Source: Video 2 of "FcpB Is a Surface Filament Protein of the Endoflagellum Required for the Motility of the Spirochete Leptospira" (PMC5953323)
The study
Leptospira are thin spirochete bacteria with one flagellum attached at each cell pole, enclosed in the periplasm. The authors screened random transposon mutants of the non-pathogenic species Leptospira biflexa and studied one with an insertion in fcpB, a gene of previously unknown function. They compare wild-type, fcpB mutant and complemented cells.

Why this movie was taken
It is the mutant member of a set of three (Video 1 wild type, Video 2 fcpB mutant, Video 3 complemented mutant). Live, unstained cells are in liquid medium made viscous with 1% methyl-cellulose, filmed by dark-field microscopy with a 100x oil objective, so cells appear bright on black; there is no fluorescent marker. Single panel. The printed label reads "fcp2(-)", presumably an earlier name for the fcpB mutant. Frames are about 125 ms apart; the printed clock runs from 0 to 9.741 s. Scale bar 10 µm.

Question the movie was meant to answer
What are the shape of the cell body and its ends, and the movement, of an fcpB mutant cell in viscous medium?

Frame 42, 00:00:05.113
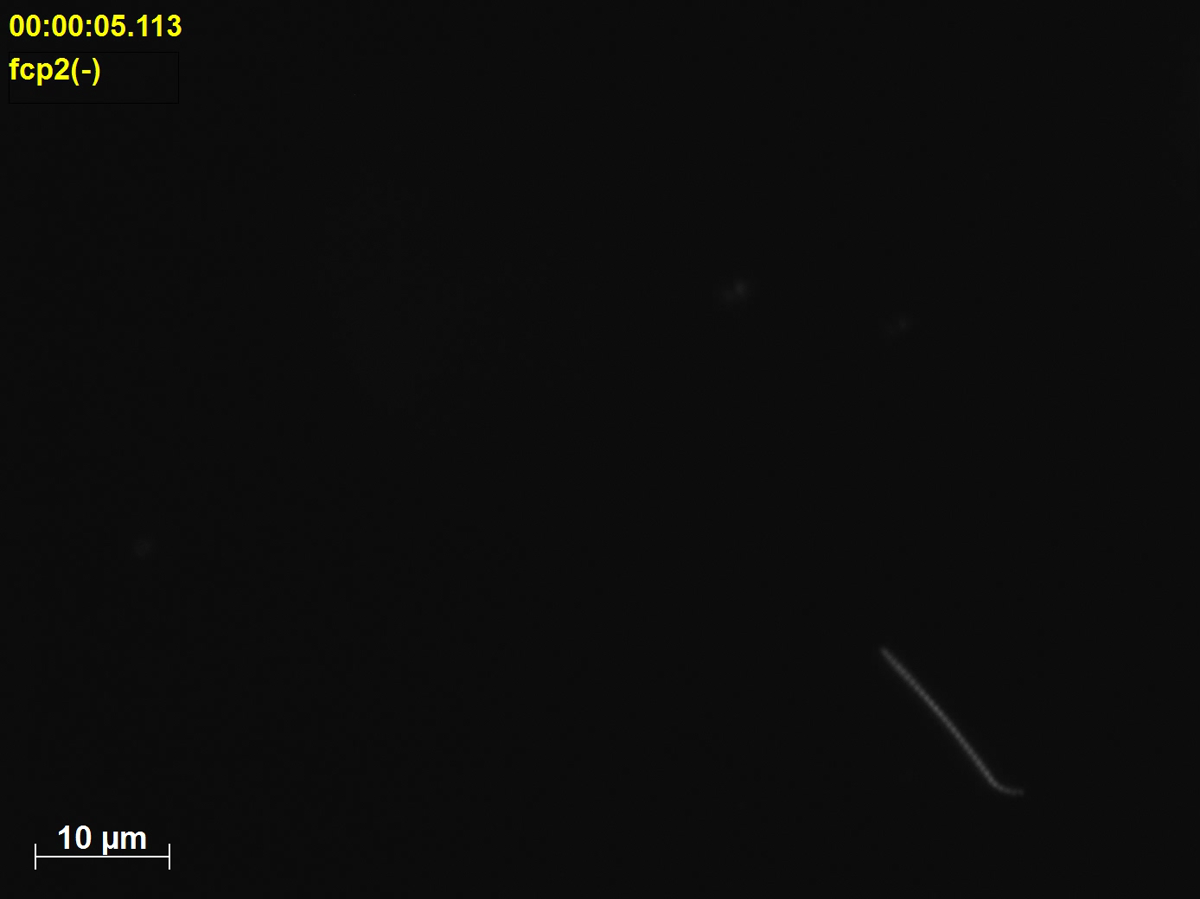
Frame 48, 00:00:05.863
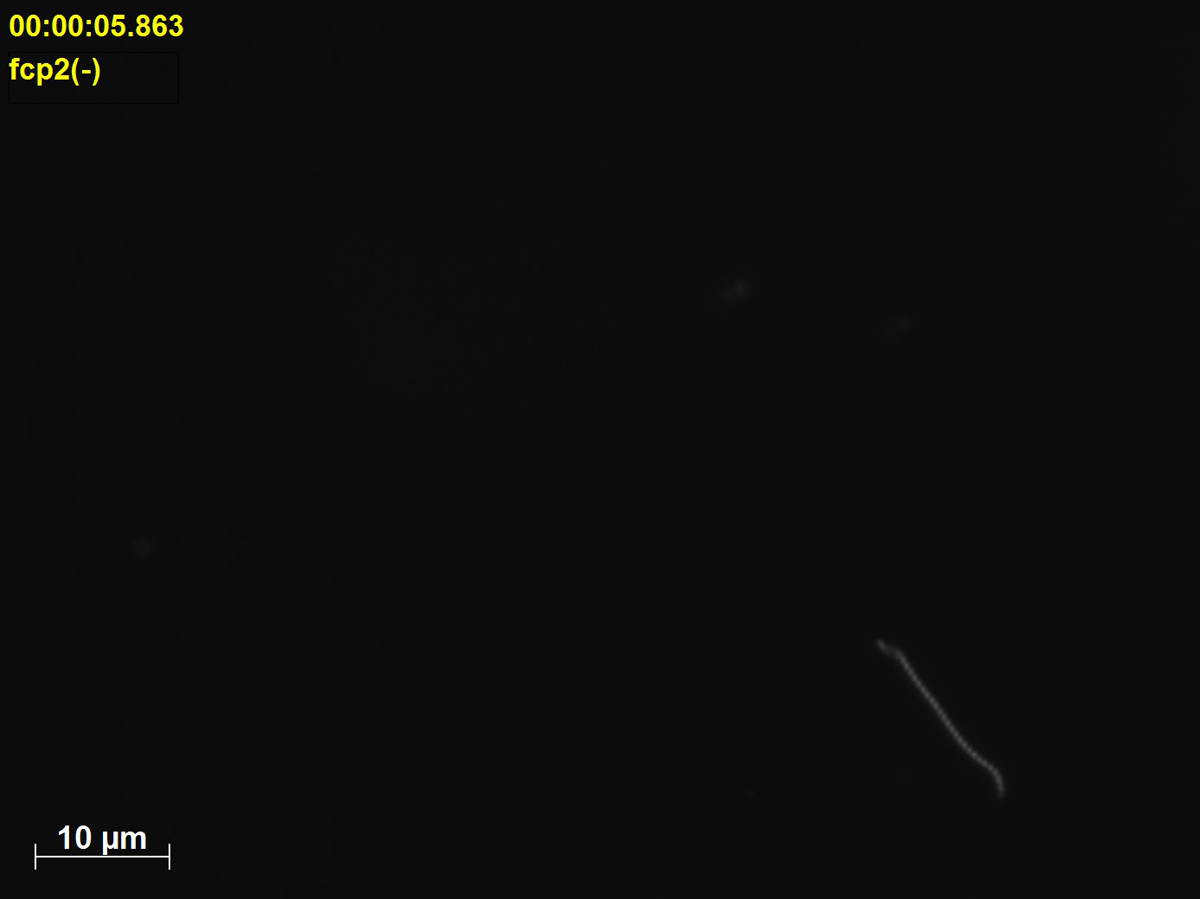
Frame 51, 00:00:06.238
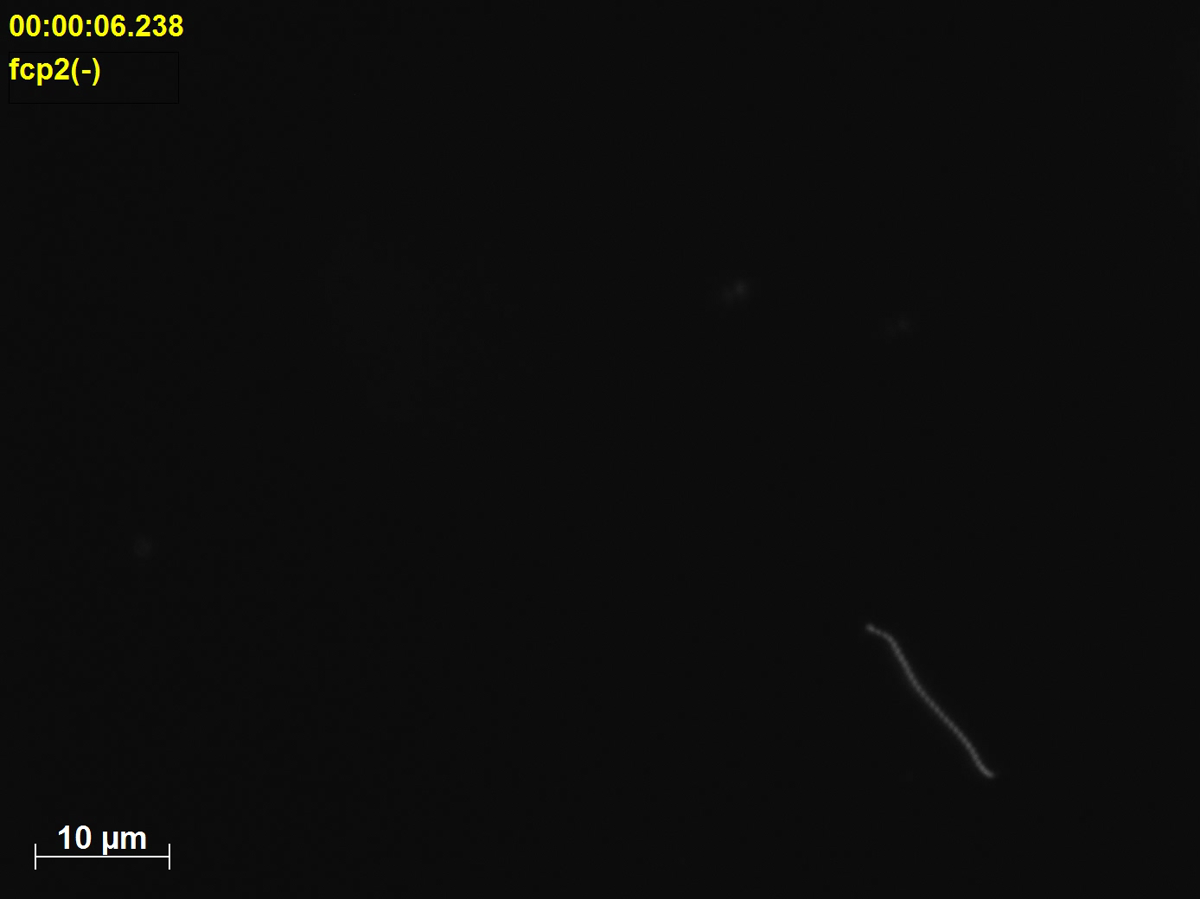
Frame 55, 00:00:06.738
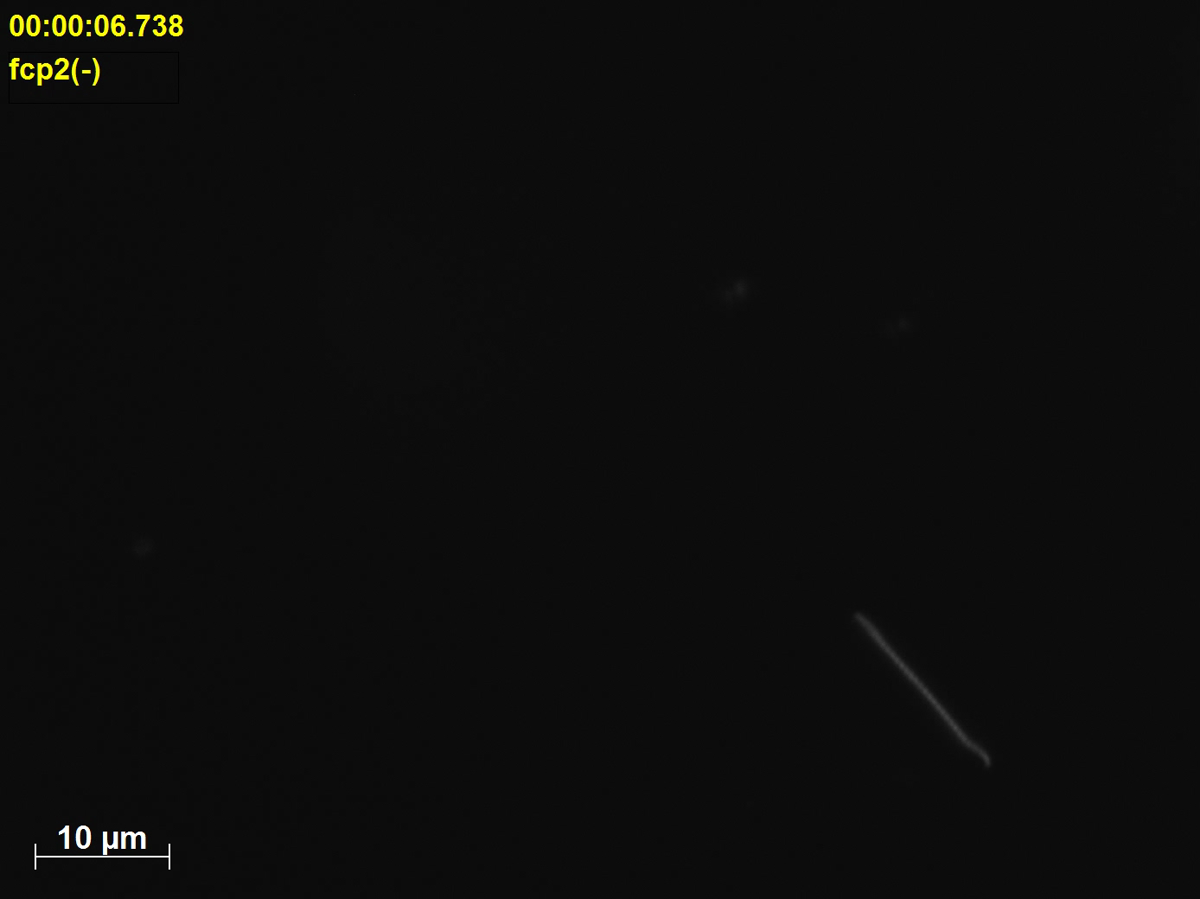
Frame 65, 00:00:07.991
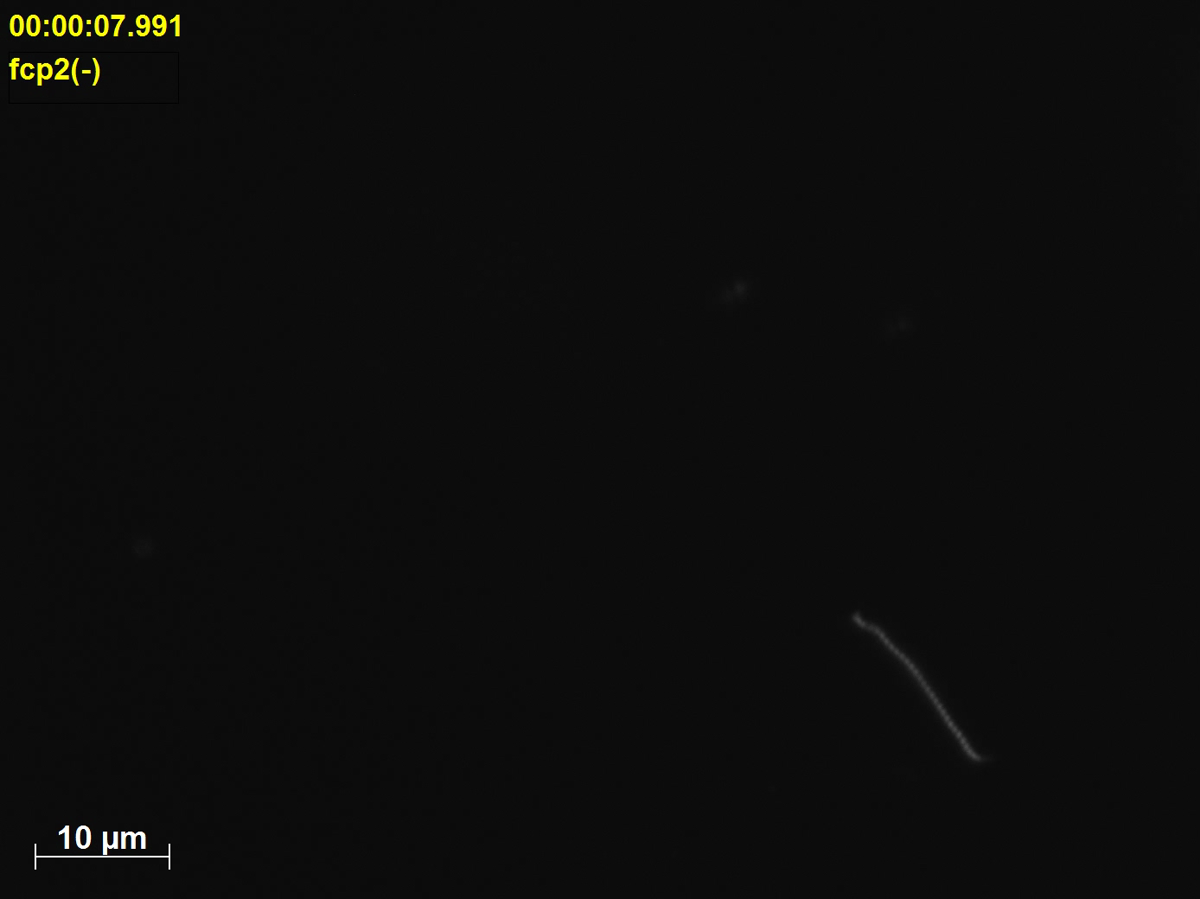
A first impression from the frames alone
The mutant end switches between hook and straight, as if the hook shape survives and only the spiral shape is lost. Frames show: the end that leads is hooked before a run, straight during it (frames 41-43, 50, 54-56, 70-72) and hooked again within about one frame of stopping (45, 51-52, 58, 74). The opposite pole was also straight when it led the first run. Known from other work: in wild-type Leptospira the leading end is a gyrating spiral and the trailing end a hook, and the two shapes go with opposite motor senses. Inference: without intact fcpB, one motor sense still bends the end into a hook, while the other leaves it straight instead of spiral. That is a one-sided defect rather than a general failure to bend, and a uniformly softer flagellum does not obviously predict it. A narrow, fast gyration hidden by exposure remains possible.

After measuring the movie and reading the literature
Mutant's leading end straightens but stopped ends hook
In a film of one Leptospira cell lacking the flagellar protein FcpB, the leading end went almost straight in all five swimming runs although the ends usually bent into hooks when the cell stopped, whereas the leading end of one normal and one repaired cell whirled in a wide cone.

Three tests that the full claim needs cannot be made here: rotation sense, high-speed imaging of the leading end, and a second mutant cell. What follows concerns one cell per strain.

Leptospira has one internal flagellum at each pole. Normally the leading end whirls as an open spiral and the trailing end is a hook; the shapes interchange, probably when a motor reverses. What remains without the sheath protein FcpB?

The observation is real. The mutant's leading end was straight in 5 of 5 runs, four with one pole leading and one with the other; in the wild-type cell it was straight in 0 of 6 and in the complemented cell in 0 of 18. In the later runs the same end was hooked before moving and hooked again within one or two frames of stopping. Its sideways spread fell from 0.45 to 0.15 µm with no change in focus. Control leading ends are wide blurred cones, 0.32 and 0.45 µm, and matching for speed does not remove the difference.

At rest the strains are more alike: 0.39 µm in the mutant, 0.49 and 0.48 in the controls. The mutant keeps about 0.79 of wild-type bend at rest and 0.46 at the leading end, a ratio of 0.57 (0.29-0.88), with no allowance for variation between cells. A spiral of about 0.2 µm radius could hide in the 33 ms exposure, whereas a full-size one would have been seen. 'Strongly reduced' is shown; 'lost' is not.

Several results oppose a clean 'hook kept, spiral lost' switch. In 1 of 5 runs the trailing end was also straight. Still ends looked straight in 20 of 82 cases against 3 of 66 and 0 of 24 in controls, partly perhaps through projection. The hook is weaker too, and a leading end narrower than the trailing one is also common in controls. Shape therefore does not map one-to-one on leading and trailing.

The source paper mentions weakly bent ends, but says the mutant cannot form hooks and swims with something like a spiral in front. Its film shows nearly the opposite; its figures show still cells, agar spread and speeds. The nearest paper, PMC13144727, reports five-fold softer fcpB filaments and nearly straight ends, not separated by swimming state in the passages read. Softness is probably the root. Why the leading end suffers more, by threshold, rotation load or motor sense, is untested, as is the source of thrust. High-speed films of many mutant cells with a bead marking rotation would decide it.

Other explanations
1) Small, fast gyration hidden by the 33 ms exposure. Blurring straight mutant ends with rings gives R=0.15 for 0.2 µm radius and 0.34 for 0.5 µm. A full-size spiral is excluded in this cell; one up to about 0.2 µm is not. Compatible with the best explanation (a reduced spiral); probability 0.5.
2) Uniformly softer flagellum with everything reduced alike. For: PMC13144727 estimates about five-fold softer filaments; the hook here is also reduced; the leading and still ratio intervals touch (0.24-0.68, 0.67-0.96). Against: ratio of ratios 0.57, interval below 1. A soft flagellum plus a bending threshold or rotation load could also give the unequal loss, and is not excluded. Probability 0.35.
3) Straight end = resting or paused flagellum. For: both ends straight in run 1, and the published still mutant is nearly straight. Against: in 5 of 5 runs the leading end is straight when the cell moves fastest, and hooks when it stops. Probability 0.15.
4) Focus or projection. Against: unchanged body width and 5 of 5 runs; the longest straight still streak is 2 frames. For: projection may explain part of the 20/82 straight still ends. Probability 0.03 for the main observation.

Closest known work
PMC13144727 (EMBO J 2026; passages opened) is nearest. Same: L. biflexa fcpB knockout with nearly straight, slightly curved ends, filaments about five times softer, about 70% of wild-type speed in 0.5% methylcellulose. Differs: end curvature is one value from 12 mutant ends, not divided by swimming state in the passages read. Left as new: in one cell, bending depends on state, with the leading end straight in 5 of 5 runs and hooks at rest.
PMC7225975 (opened) and PMC5892894 (opened): wild-type spiral/hook interchange and thrust from spiral gyration; fcpA mutant lacks end curvature; no fcpB shape by state found.
PMC7065911 (opened) and PMC13518957 (opened): sheath structure and curvature; no such measurement found.
PMC8837006 and PMC7434897: search openings only. Kan & Wolgemuth 2007 (theory that would test the softening rival) was searched for and not found.

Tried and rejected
A first tracker cut the cell off below row 780, giving wrong lengths and lower-pole values for frames 6-49; discarded and redone (a check returned nothing). Velocity comes from tip midpoints, so hook straightening could mimic motion, but length differs only 15.0 vs 15.4 µm. The strict hook/straight rule was rejected: 1 of 5 runs has an unhooked trailing end and 20 of 82 still ends look straight. 'Leading narrower than trailing' was dropped as evidence because control cells often show it too. B leading at 0.17 is mostly one start-of-run frame. Rotation sense cannot be measured at 8 frames/s.

